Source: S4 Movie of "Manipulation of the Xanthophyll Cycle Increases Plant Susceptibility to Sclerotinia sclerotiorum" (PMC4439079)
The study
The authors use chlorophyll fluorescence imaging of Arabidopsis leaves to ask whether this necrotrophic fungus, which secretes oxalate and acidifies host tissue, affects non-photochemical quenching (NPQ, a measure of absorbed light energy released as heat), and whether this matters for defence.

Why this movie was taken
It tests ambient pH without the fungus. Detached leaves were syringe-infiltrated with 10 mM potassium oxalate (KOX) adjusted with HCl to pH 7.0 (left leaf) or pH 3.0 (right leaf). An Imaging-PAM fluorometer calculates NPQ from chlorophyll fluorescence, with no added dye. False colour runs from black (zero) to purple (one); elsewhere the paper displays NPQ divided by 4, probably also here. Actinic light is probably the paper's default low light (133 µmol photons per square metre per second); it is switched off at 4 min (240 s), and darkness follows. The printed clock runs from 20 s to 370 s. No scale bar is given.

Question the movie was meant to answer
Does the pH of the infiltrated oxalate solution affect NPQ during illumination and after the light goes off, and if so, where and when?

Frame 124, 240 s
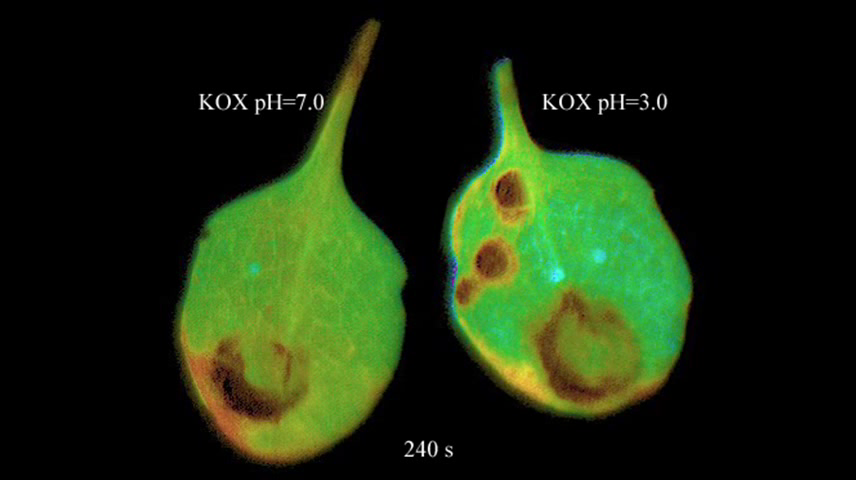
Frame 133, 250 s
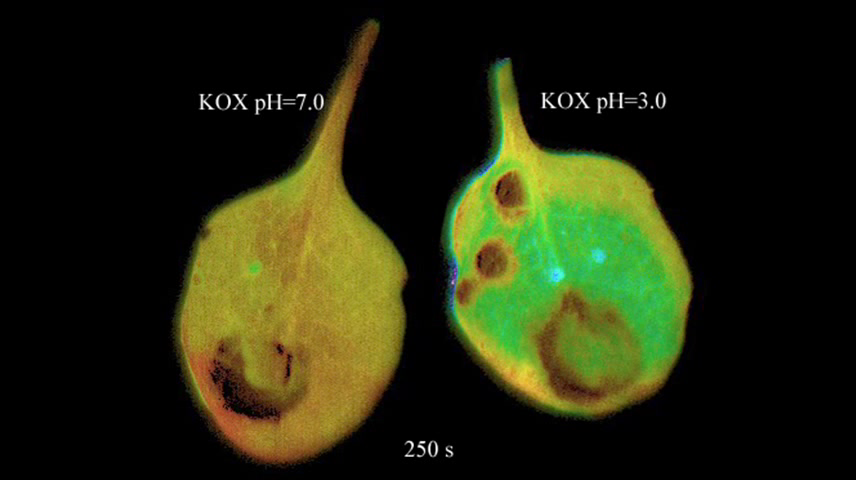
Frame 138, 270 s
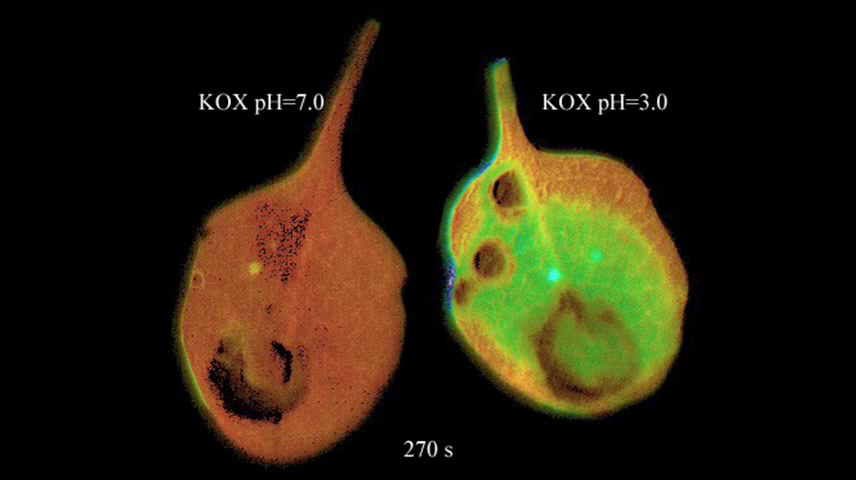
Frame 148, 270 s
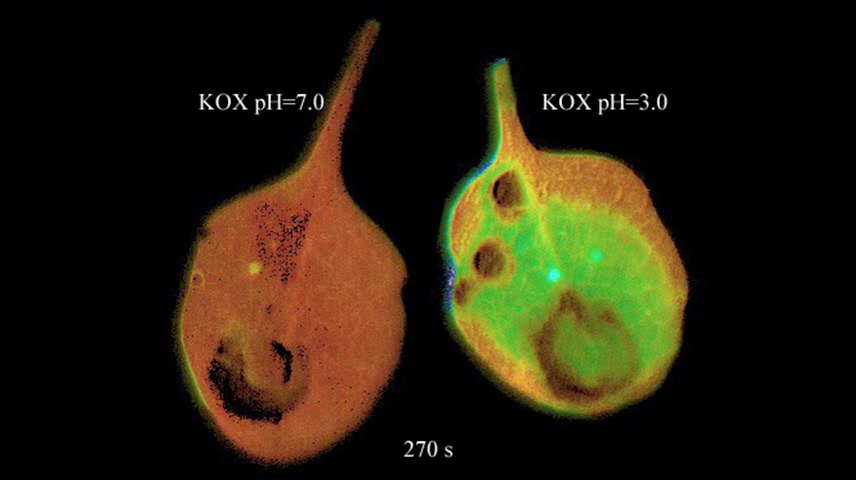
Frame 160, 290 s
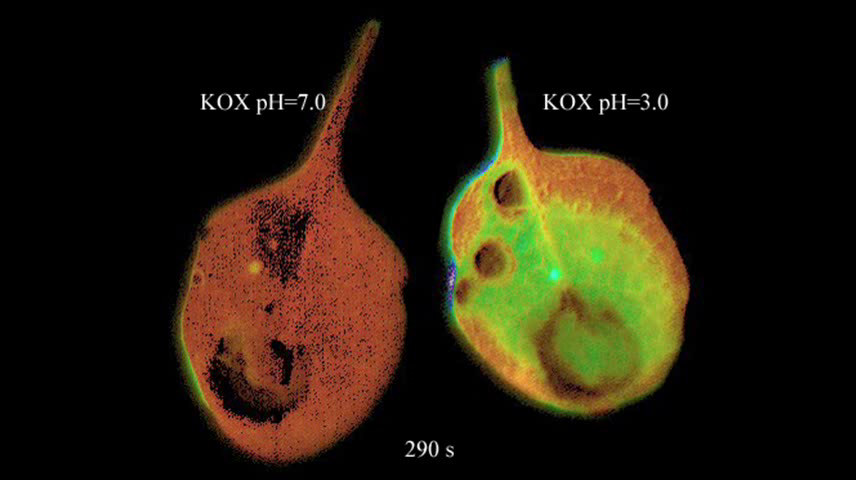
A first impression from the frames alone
Light-off reverses the NPQ ranking: tissue that quenched less in light retains more in darkness. Seen: at 240 s the ring interior has clearly lower NPQ than the central blade around it. It rises slightly when light goes off and holds to 370 s while its surroundings fall below it. By about 310 s the well-quenched area inside the ring also looks larger, as if the inner edge of the low band were gaining NPQ in darkness. Established: gradient-dependent quenching should fall once electron transport stops. Inference: fluorescence here is lowered by something that needs no light, such as acid held in the lumen, dark zeaxanthin formation or growing photosystem II injury. These are not simply slow-relaxing versions of the surrounding chloroplasts.

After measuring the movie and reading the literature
Acid-treated leaf patch keeps quenching after dark
In the one leaf shown after injection with acidic oxalate, a patch inside a dark ring wasted less light energy as heat than its surroundings while lit but barely switched off in darkness, so within about 10 to 70 seconds it became the more strongly quenched tissue; the same kind of crossover is already plotted in this paper for fungus-infected tissue in strong light.

The deciding tests for cause (raw Fm', Fv/Fm, pigments, nigericin, longer darkness) cannot be run on this movie, and it shows only one leaf of each treatment. What follows is therefore firm on the pattern and open on its cause.

When light goes off, healthy leaves lose most heat-dissipating quenching within a minute because the proton gradient driving it collapses. The pH 7 leaf does this across most of its blade. The pH 3 leaf does so only far from the ring.

The first reader's main observation holds. All 1941 interior pixels are below the outside median in light and all 1941 are above it after 130 s of darkness; 1934 keep over 90% of their colour value, against 415 of 22505 outside. The crossover comes at 250-270 s on the right of the leaf and 290-310 s on the left. Displacement cannot produce it. The small rise at light-off is real but is shared by the ring band and left patches, and the suggested growth of the well-quenched area is mostly contrast with falling surroundings.

The pH 7 leaf supplies a control: tissue inside its similar ring relaxes, with 0 of 249 pixels retaining 90%. So wounding alone does not explain the persistence.

The interpretation is partly supported. Quenching persists without light. But a separate state is not shown. Retention falls steeply with distance from the ring in 8 of 12 directions, suggesting a continuum; 4 directions do not fit well, and retention climbs again near the left dark patches. Those patches and the band also fail to relax, which favours injury. That the ring marks the highest acid dose is inference. Acid-locked quenching (about 50%) and photosystem II injury (about 40%) remain close; the paper's DCMU, nigericin and DTT curves also stay up or creep higher in darkness, even uninfected. Dark formation is least likely, since nothing builds after 250 s.

The other movies each repeat one part, in infected tissue. Strong light gives the reversal without a rise; low light gives a rise in 524 of 9655 zone pixels, about half robust to displacement, without a zone-wide reversal.

The source already plots the reversal for infection in strong light (Fig 2E), and reports slower relaxation at pH 3 as one curve (S2A) with lower ATP synthase activity (S2D, S3). What remains new is the zonation within the infiltrated leaf. Reviews and mutants describe slow relaxation through proton handling. This is a modest extension of a known effect.

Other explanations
(a) Photosystem II injury (qI) or irreversible Fm loss: about 40%. For: low peak with no relaxation; the near-zero band and left patches also fail to relax; in the paper DCMU-, nigericin- and DTT-treated leaves rise in light and stay up or creep higher in darkness even uninfected (S2B,C; Fig 4C). Against: fast first 20 s; interior falls slightly after 250 s instead of creeping up.

(b) Fresh quenching formed in darkness: about 5%. For: +4.8 step here and the S3 step. Against: no build-up from 250 to 370 s, and the step is shared by band and patches. Less complete closure of centres by the pulse once actinic light is off could also give it (inference, untested).

(c) Mechanical injury alone: under 5%. Against: the pH 7 ring interior relaxes in 249 of 249 pixels to below 90% (median retention 0.07). It may explain near-zero bands in both leaves.

(d) Motion, wilting or display: under 5% for the reversal. Leaf rims and vein edges do show displacement artefacts.

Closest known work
Nearest: PMC4439079 (source, opened). Same: reversal in infected tissue under strong light; slow relaxation with pH 3 oxalate. Left as new: zones within the infiltrated leaf, with one that scarcely relaxes.
PMC5727089 (opened): Arabidopsis relaxation split into qE, slower qZ and irreversible qI; npq2 (zeaxanthin-rich) relaxes qE more slowly. No acid infiltration or maps in passages read.
PMC9174948 (opened): review; kea3, flap1 and dldg1 mutants relax qE slowly, linked to proton handling. Genetic, not acid-infiltrated.
PMC4956672 (opened): burning in pea lowers ATP synthase activity, acidifies the lumen and possibly the stroma, raises NPQ. Different trigger.
PMC7738668 (abstract only): sustained quenching in winter pine.
No map like this one appeared in eight searches, which match titles and abstracts only.

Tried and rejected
Rejected: expansion of the well-quenched area; motion as cause of the reversal; mechanical wounding alone; a simple radial gradient in every direction, which I claimed from one sector and which holds steeply in only 8 of 12; the light-off rise as a mark of the interior, since band and patches rise too.
Weaker than first stated: intermediate zones argue for a continuum but do not exclude injury graded in the same way.
Not possible: raw Fm', Fv/Fm, pigments. Hue was not converted to NPQ, because brightness, compression and the colour table prevent firm calibration; dim bands are least reliable. S3's rise is partly sensitive to displacement (270 of 524 px survive).

